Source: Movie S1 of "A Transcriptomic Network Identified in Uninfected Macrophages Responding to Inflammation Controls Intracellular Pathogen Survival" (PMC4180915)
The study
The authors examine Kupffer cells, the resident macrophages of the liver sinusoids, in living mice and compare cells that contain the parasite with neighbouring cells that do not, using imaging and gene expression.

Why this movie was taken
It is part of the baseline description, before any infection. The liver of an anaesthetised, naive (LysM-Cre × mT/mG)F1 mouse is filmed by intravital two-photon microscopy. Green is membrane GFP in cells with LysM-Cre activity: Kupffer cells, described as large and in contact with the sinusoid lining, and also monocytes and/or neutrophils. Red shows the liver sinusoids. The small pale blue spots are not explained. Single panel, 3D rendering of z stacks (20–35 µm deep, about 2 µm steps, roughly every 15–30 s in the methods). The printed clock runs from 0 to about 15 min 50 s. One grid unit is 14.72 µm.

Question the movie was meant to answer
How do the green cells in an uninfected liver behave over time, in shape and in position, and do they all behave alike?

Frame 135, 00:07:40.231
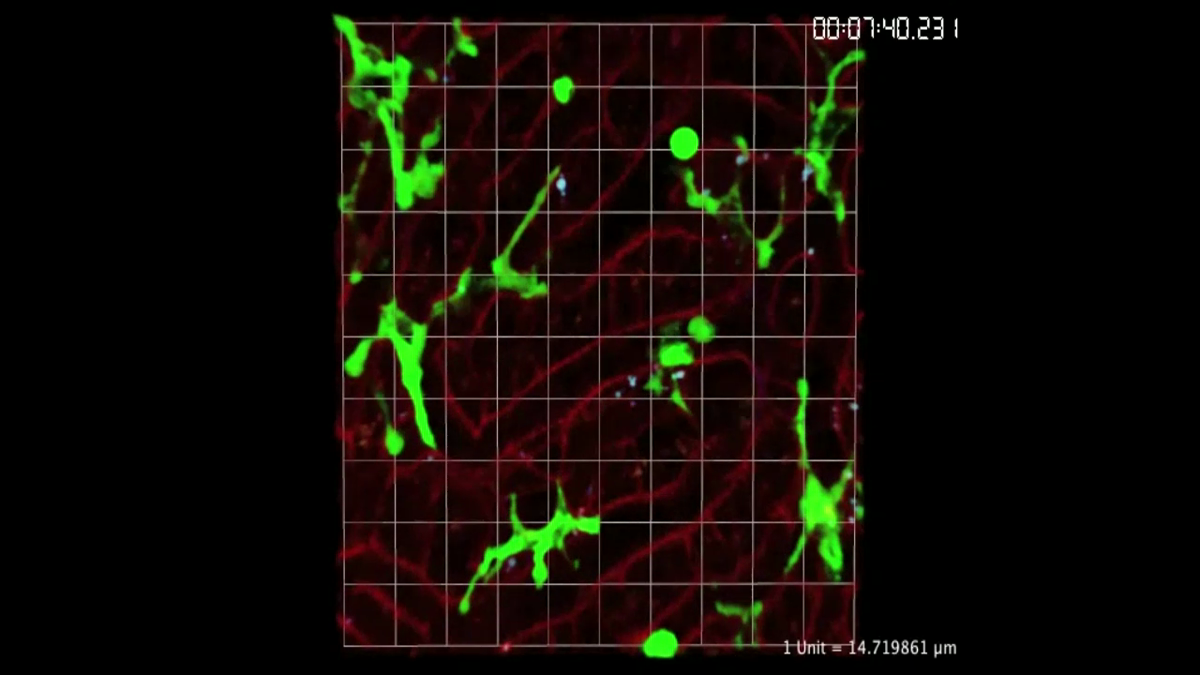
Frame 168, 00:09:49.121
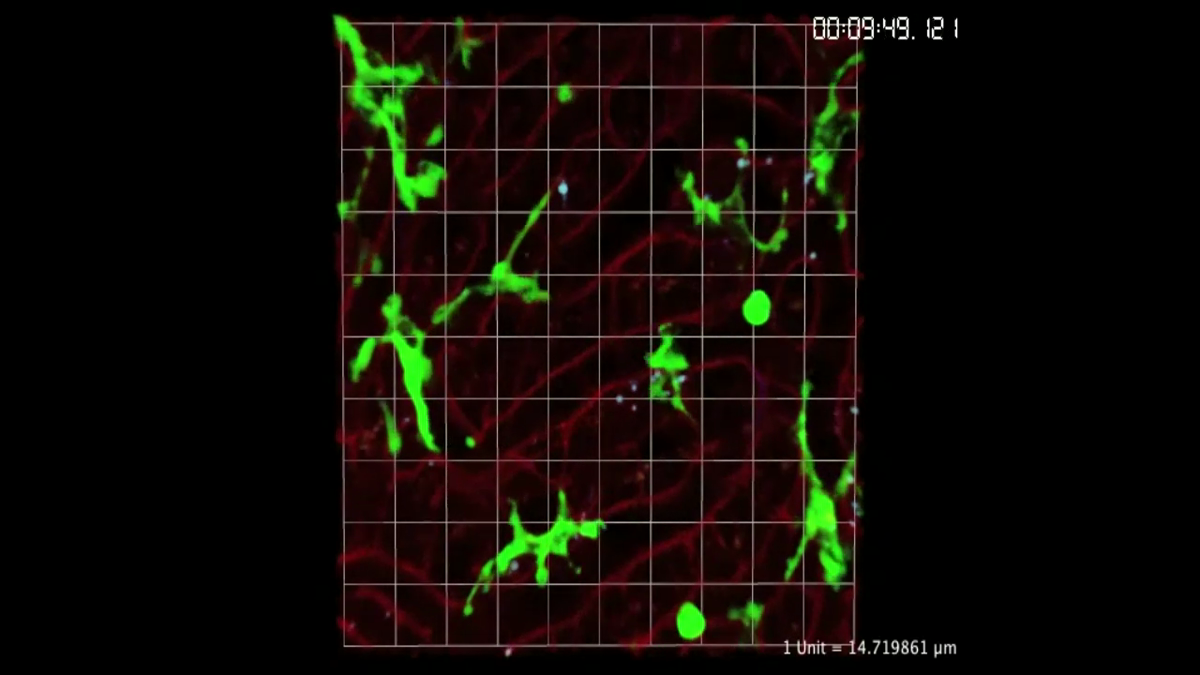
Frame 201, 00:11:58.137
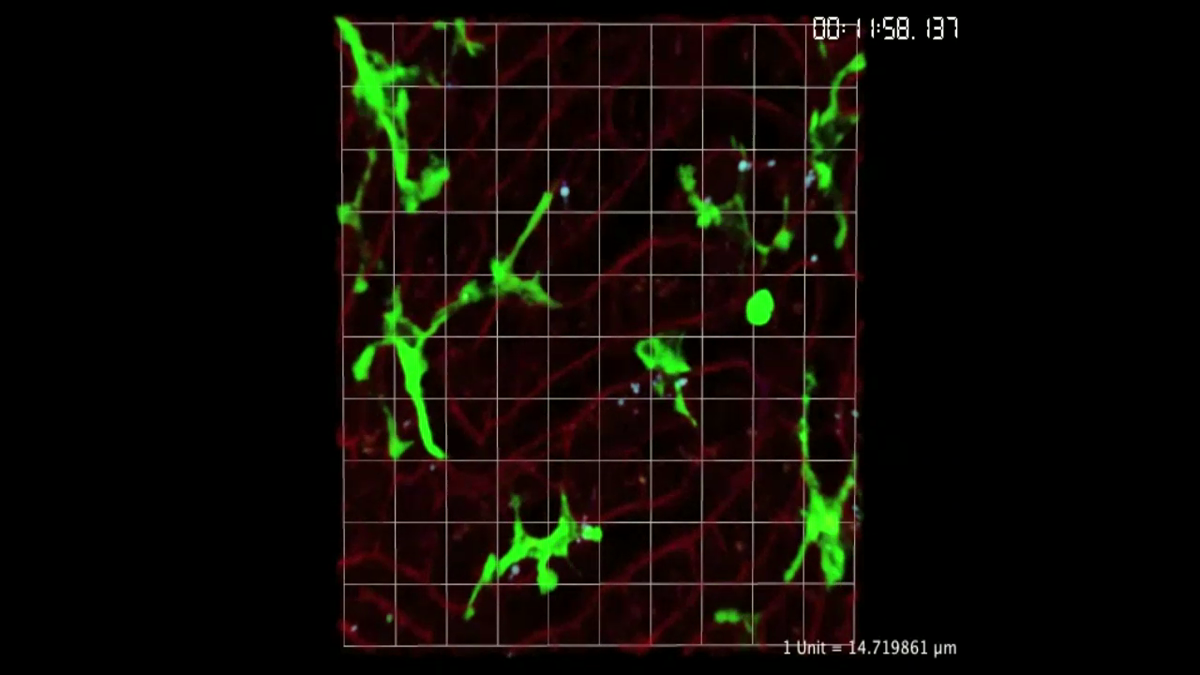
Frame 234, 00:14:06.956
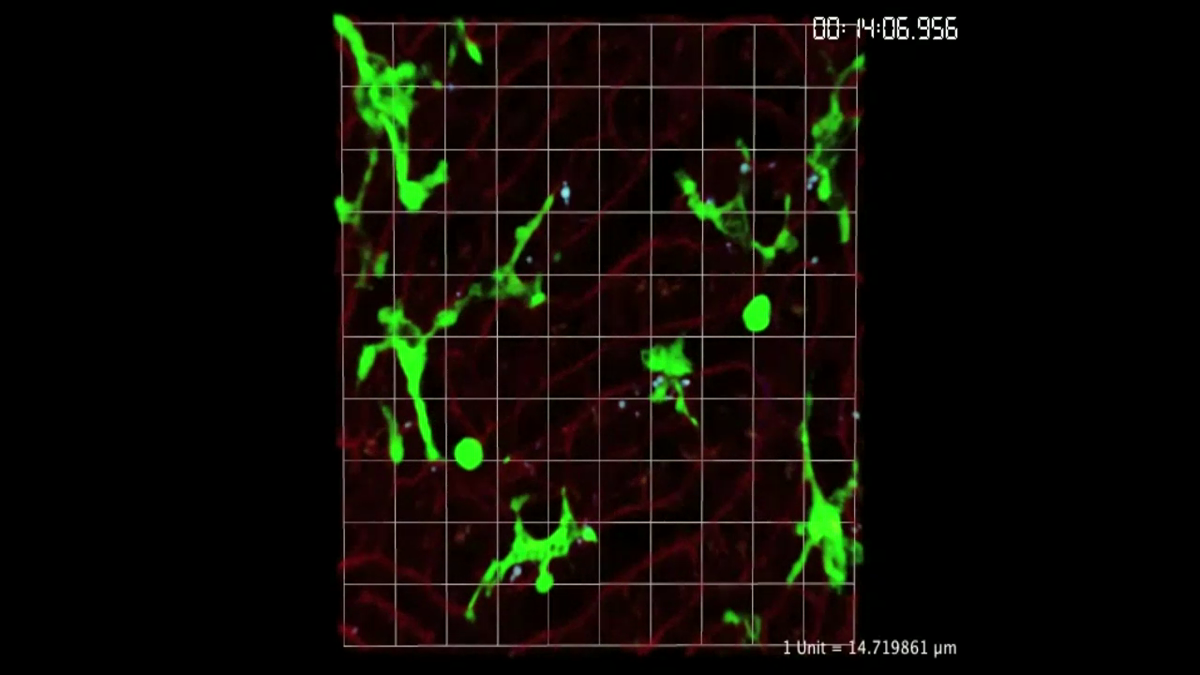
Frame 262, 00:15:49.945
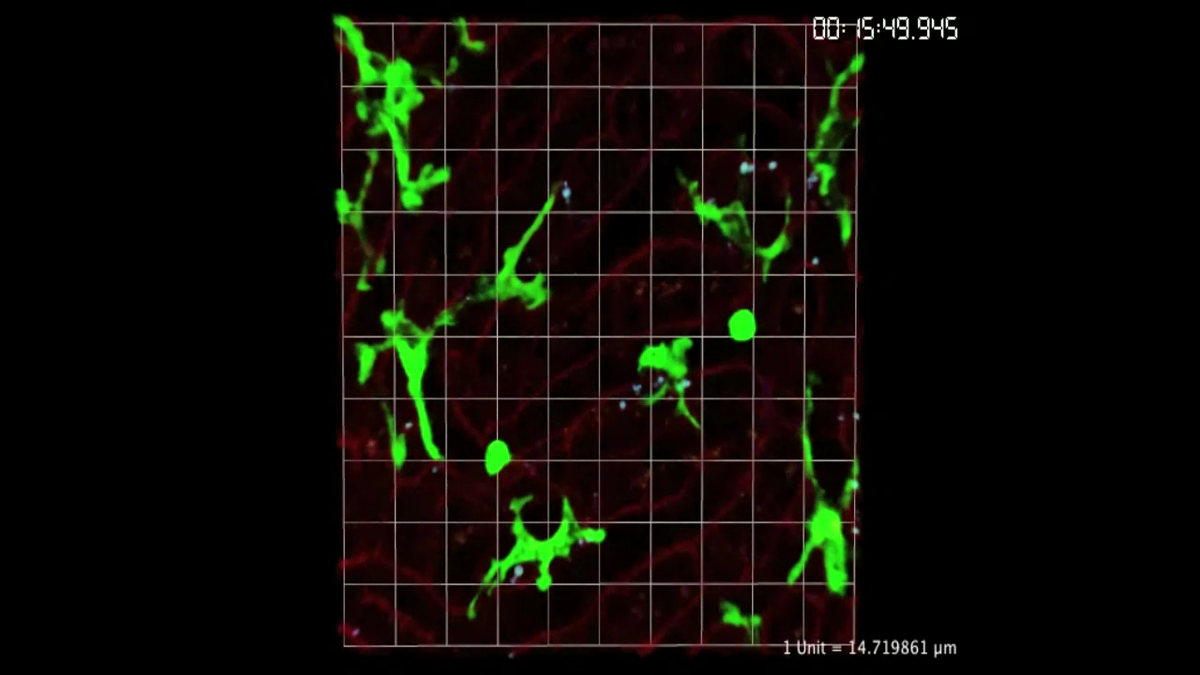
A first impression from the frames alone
Tiny GFP-positive bodies travel a route that a leukocyte later follows. Seen: a bright body far smaller than a leukocyte lies beyond the tip at 9:36, creeps several micrometres away by 10:53 and elongates. A thin sliver appears farther along at 13:54-14:07. A full-size round cell then stands near the tip at 14:07 and creeps along a similar route. Its speed is far too slow for free flow. Inference: a shed membrane fragment, migrasome-like body or platelet-sized particle dragging on the wall; alternatively the cap of a crawling cell mostly outside the imaged depth. The earlier notes do not describe these bodies.

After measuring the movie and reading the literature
Tiny membrane particle creeping along a liver capillary
In a film of one healthy mouse liver, a green speck about 2 µm across crept along a capillary for about a minute and a half and vanished; neutrophils in healthy liver have since been reported to shed specks of this size that roll along the vessel wall, so this is probably one of those.

What could not be tested comes first. There are no raw z stacks and no stains, and neither moving body was seen being released (0 of 2). So 'detached fragment' is a best reading, and 'from a neutrophil' is inferred.

What is seen: in one field of one healthy mouse, a green speck sits beyond a Kupffer cell's tip in eight consecutive volumes, 9:23 to 10:53. It keeps 3.4–4.3 µm², against about 50 µm² for the leukocyte that comes later. The place is dark before and after, and no green surrounds the speck. It creeps at 2.4–4.1 µm/min to the tip of a V-shaped wall, jumps 3.9 µm round it and is gone. The field barely drifts. A second, larger body moves for three volumes at 0:19–0:34.

The first reader's story of a shared route is weak. The late sliver is faint, lasts two volumes and follows 13 empty ones. The leukocyte uses the same vessel, and covers 7 of 8 earlier positions but not the last. Sharing a sinusoid is expected of anything in the blood (inference).

The main rival is a cell lying mostly outside the imaged depth. One cell in the movie does leave that way: when as small as our body it dims and is lost in three volumes, while the body stays bright for eight. But this is a single control, most round cells leave between volumes, and a thin process is not excluded.

Some results count against my reading. No full-size cell entered the corridor in the 47 earlier volumes, so no parent is in view. The second body is about 3 µm wide, at the published size cut. Colour was no help, because small cell caps look equally reddish. The long Kupffer cell's area was lowest just before the body appeared, though it then rose. In the other movie, 5 of 5 isolated spots last one volume, so the slow kind is not repeated.

The source paper does not mention the bodies in the passages searched, and its stills of this movie miss all three windows. A 2024 study reports neutrophil vesicles up to 3 µm in the same vessels, rolling over the endothelium in healthy mice. Size, place and motion agree.

My reading: a membrane fragment from a myeloid cell dragged along the wall, about 58%. The event is genuine, but of a kind already described.

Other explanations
1. Thin process or cap of a leukocyte mostly outside the imaged depth: about 28%. For: only a rendering exists, 2 µm z step, and a cell at the top of this movie dwindles to a dot in place. Against, on one control: that cell, once as small as body 1, dims and is gone in 3 volumes (5.8, 3.8, 0.7 µm²; peak 147, 128, 85). It is the only dwindling exit seen; most round cells leave between volumes, so the control is n = 1 and does not test a thin pseudopod.
2. Piece of the long Kupffer cell's tip: about 8%. For: the cell's area is lowest (56.3 µm²) just before body 1 appears about 9 µm away. Against: area then rises to 68.3 µm²; no green link.
3. Green platelet: about 3%. In mT/mG mice platelets are red unless recombined in their own lineage (PMC8037568); not tested for LysM-Cre.
4. Noise, compression or autofluorescence: about 3%. Against: 8 volumes, coherent path, green not pale blue.
The sliver could be any of these; body 2 was followed too briefly to decide.

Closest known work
Nearest: PMC10897202 (opened). Same: liver sinusoids of living mice, healthy as well as endotoxaemic; neutrophil vesicles up to 3 µm; most attached, some moving along the wall; in healthy mice vesicles from non-polarized neutrophils rolled over endothelium; release seen live. Macrophage vesicles adhered and did not roll; no platelet vesicles on the wall. Differs: antibody label and spinning disk. Left as new: only an example in a genetic membrane reporter with a turn at a wall tip.
PMC11251984 (opened in passages): neutrophil migrasomes in mouse liver vessels, about 1 µm, moving fast with the blood in unwounded tissue.
PMC9525399 (opened in passages): motile Kupffer protrusions in LysM-reporter liver; no shedding in passages read.
PMC8037568 (opened in passages): platelet colours in mT/mG mice.
PMC13419584 (preprint, opened in passages): motile anuclear neutrophil bodies in inflamed lung; different organ and state.

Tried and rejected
Sliver is body 1 again: 13 empty volumes between, dimmer, thinner. Leukocyte follows the body's track: same vessel only, 1 of 8 positions outside its footprint. Kupffer tip lost a piece: area rose instead. Colour as a test of origin: failed, small cell caps look the same. mmc5 repeats it: 5 of 5 spots last one volume. Automatic spot search: 77 detections in Movie S1, largely recurrent sites at Kupffer ends and edges, so no clean rate; bodies 1 and 2 were picked out by eye.

